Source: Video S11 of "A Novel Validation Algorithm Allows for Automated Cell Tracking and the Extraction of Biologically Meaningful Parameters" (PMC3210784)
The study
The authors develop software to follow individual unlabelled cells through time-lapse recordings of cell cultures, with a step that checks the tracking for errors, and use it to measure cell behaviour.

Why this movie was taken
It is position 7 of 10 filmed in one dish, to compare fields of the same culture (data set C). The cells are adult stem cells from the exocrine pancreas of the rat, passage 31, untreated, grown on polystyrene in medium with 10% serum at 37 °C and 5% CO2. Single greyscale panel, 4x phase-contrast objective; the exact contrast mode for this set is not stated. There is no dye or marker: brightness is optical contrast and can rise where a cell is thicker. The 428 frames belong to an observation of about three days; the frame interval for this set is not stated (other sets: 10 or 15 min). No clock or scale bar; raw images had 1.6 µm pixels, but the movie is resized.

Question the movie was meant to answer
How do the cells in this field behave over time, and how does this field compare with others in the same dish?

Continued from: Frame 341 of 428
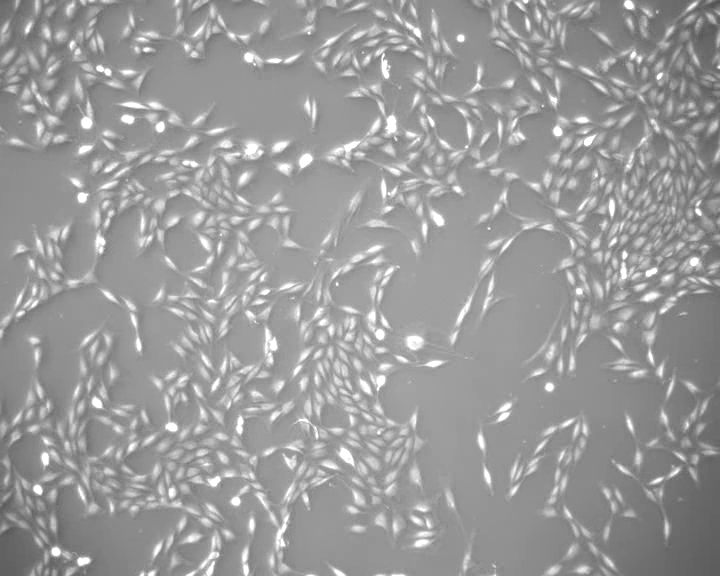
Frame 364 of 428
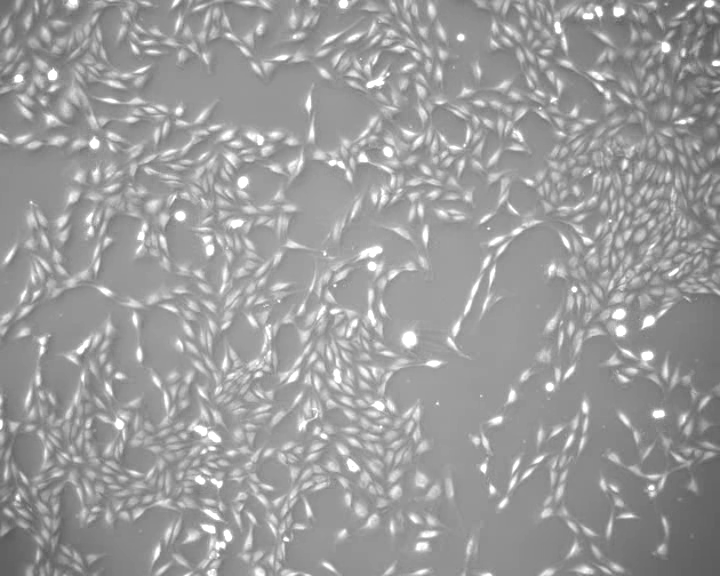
The culture keeps proliferating, with attached cells now roughly 1,080, and mitosis still passes through one patch after another. About six cells of the upper-left group are round together at 345, bright pairs by 349 and flat by 353; the lower-left group then has its own bout at 353–356, with more rounding at its lower end by 364. At the crowded file's lower end, a row of small round cells at 360 has flattened by 364, while larger cells just below have newly rounded. This again fits subclones with inherited cycle phase and no clear block by packing.

Gaps close as daughters respread: a small pocket within the file nearly disappears. The divided lone pair, static until now, realigns end to end and reaches the chain below it, so migration contributes too.

The large cell right of the central cluster rounds fully by 351–354 and is still undivided at 364, with fine strands beside it. The same cell stayed round for about 35 frames earlier and respread single, so a second stalled mitosis, perhaps in a polyploid cell, is now the likelier reading; gradual detachment remains possible. The bright body mainly reorients; the isolated round cell is inert.

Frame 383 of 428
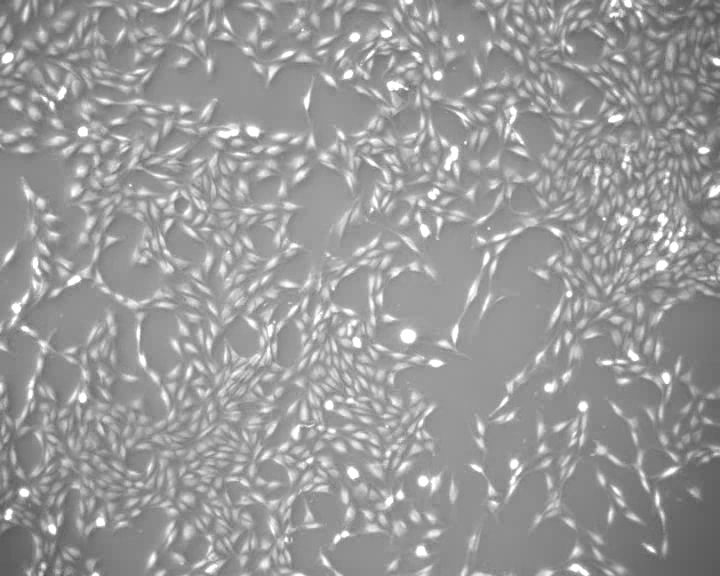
The culture keeps proliferating, with attached cells now roughly 1,220, and the crowded file's interior begins another round of probable mitosis. Scattered cells round there at 370–373. At 377–380, bright small pairs fill its upper and middle rows, many aligned with neighbouring cells, perhaps because packing orients division or respreading. By 383 most of these have flattened and rounding is concentrated lower in the file, again consistent with subclones offset in cycle phase; even the tightest region shows no clear block to division.

The large round cells at the file's lower end form paired lobes by 367 and are largely flat by 370. A margin cell on its left side rounds by 370, splits by 373 and respreads by 377–383, so crowded and edge cells divide on similar timescales.

The lower-left group's round cells also flatten, leaving a nearly continuous sheet, although large gaps remain elsewhere. The large round cell right of the central cluster is still undivided about 30 frames after it rounded fully. Most cells in this field finish rounding and splitting in a few frames, so normal mitosis is unlikely; arrest in mitosis fits best, with loosening adhesion as the alternative. The isolated round cell stays inert.

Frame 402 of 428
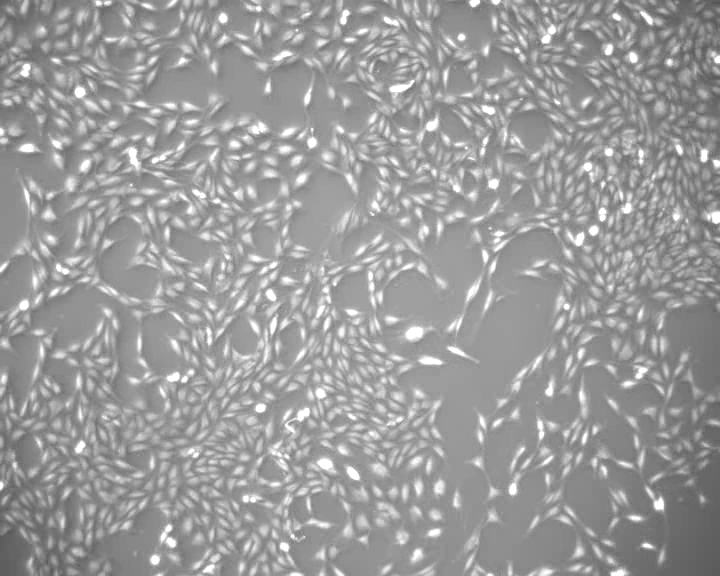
The culture keeps proliferating, with attached cells now roughly 1,380. In the crowded file, the lower burst of probable mitosis ends in small paired cells by 389 and a mostly flat sheet by 396. New rounding follows in a different patch, the middle and left margin, at 399–402, as expected of subclones offset in cycle phase.

In the bridging chain, a cell rounds by 396, forms two lobes along the chain by 399 and is flattening by 402, so a cell under neighbour tension can divide without obviously breaking the bridge. Another at the chain's free end is round at 391–393 and respreads along the same line.

The large round cell right of the central cluster elongates from 393 and is broad and pointed by 402, with no visible daughters. It has now rounded for about 40 frames and re-adhered as one cell for a second time, which fits mitotic slippage, although without a view of its chromosomes a non-mitotic delay cannot be excluded.

The upper-middle cells now curve around one another in a whorl, probably because crowded spindles align with neighbours. The bright body at its lower rim elongates; the isolated round cell stays inert.

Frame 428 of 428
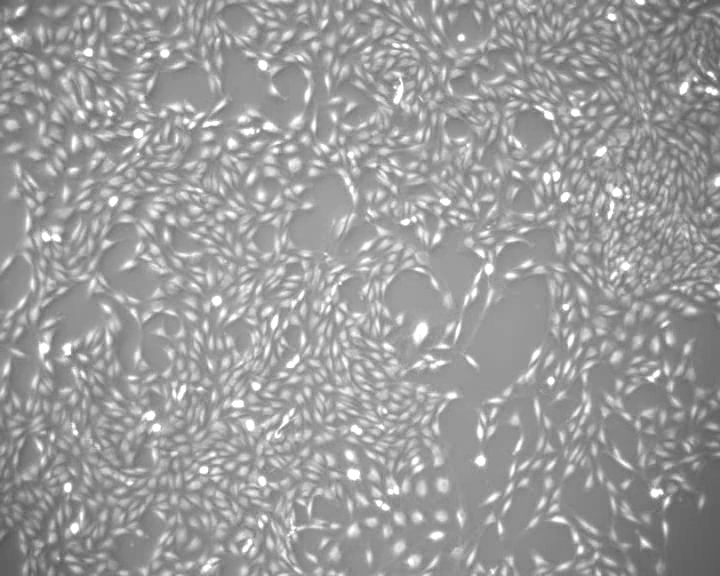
The culture is still proliferating as the movie ends, with attached cells roughly 1,600. That is just over four doublings from about 85, or one every 17 h on average if the movie spans three days. Edge traffic and crowding make late counts the least certain.

In the crowded file, the middle burst resolves into small flattened cells by 406–411. Rounding then gathers at its lower end from 413 to 421 and is mostly flat by 424, while other cells round at its left margin by 428. Offset subclones still fit. Cells in the file have been entering rounding about as often as cells in looser areas, so even the tightest packing imposes no clear block. The upper-left sheet has its own brief bout at 424.

Respreading cells subdivide the upper-left gap into smaller pockets, yet bare areas persist, probably because aligned, linked cells hold their edges under tension. One bridging cell rounds without breaking the chain. The bright body at the whorl only reorients, and the isolated round cell never revives. The large cell right of the central cluster ends as a single cell, while its neighbours have doubled about four times.

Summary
Rat pancreatic stem cells crawl, divide and fill the plastic. In cells of this kind, integrin adhesion supports spreading, actomyosin drives movement, and serum factors sustain both migration and the cell cycle.

The field begins with 80–90 mostly solitary spindles. Cells repeatedly round, split and respread, many within 5–15 frames. By frame 158 (about 26 h if 428 frames span three days) about 210 cells form chains and small groups. By 253 (about 42 h) roughly 465 form clusters, and by 321 (about 54 h) roughly 770 form linked networks. At 428 about 1,600 cells make an almost continuous sheet around bare pockets; open plastic has fallen from about nine tenths of the field to about one tenth.

That is just over four doublings, with edge traffic uncorrected. Growth was slowest at first (near 25 h per doubling over the first 130 frames), fastest around 130–260 (about 15 h), then 17–19 h. Division and respreading closed most gaps, with migration bridging some. Packing shortened and aligned cells, but cells in the tightest region rounded about as often as cells elsewhere.

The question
Behaviour within the field is clear: most cells are motile but move little overall, and they divide repeatedly. Groups grow locally (frames 1, 158, 253, 321, 428). Clear deaths are rare, although drifting round bodies early on suggest some unattached or dead cells. A rod-like bright body is the exception in motion: it enters from the edge at 148 and at times covers about its own length per frame, probably as a weakly adherent living cell. Density stays uneven: the crowded file becomes the tightest region, while bare areas persist toward the lower right.

This field looks typical. Counted the same way, it grows about 18-fold. Positions 1, 4, 6, 8 and 10 grow about 14- to 22-fold, and all keep bare pockets. Four of them start at about 83–106 cells and end near 1,500–1,670. Position 10 starts with about 54 and ends near 1,160, so final density mostly follows seeding. Exact speeds, cycle times and death rates still need tracks and a confirmed frame interval.

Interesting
1. Close neighbours tend to enter mitosis together (219–225, 334–338, 345–353). Cells within about two cell lengths start rounding within a frame of each other about a third more often than if timing were shuffled; farther apart, the excess falls to about a tenth, the same as for distant cells. So the synchrony is real but local and modest, and some larger bursts may be coincidence. Related cells probably inherit cycle timing, since sisters elsewhere have similar cycle lengths [PMC7018508], though a local signal is possible. Track lineages with a FUCCI cycle reporter, and mix differently labelled cells before plating.

2. One large cell right of the central group can be followed through the movie. It rounds at about 110–145 and again at about 351–393, six hours or so each time, and both times respreads single. It leaves no visible daughters while the field doubles about four times. Mitotic slippage in a polyploid cell is the likeliest reading, but nothing here shows its chromosomes, and a non-mitotic cause is possible. Test with histone-reporter imaging, DNA content and senescence staining.

3. Bare pockets keep smooth, rounded edges bordered by curved, end-to-end cells (321, 428). Tension along linked cells may resist closure, but poor local adhesion could also explain it. The pattern is clear; the mechanism is a guess. Test with laser cuts, mild myosin inhibition and uniform matrix coating.

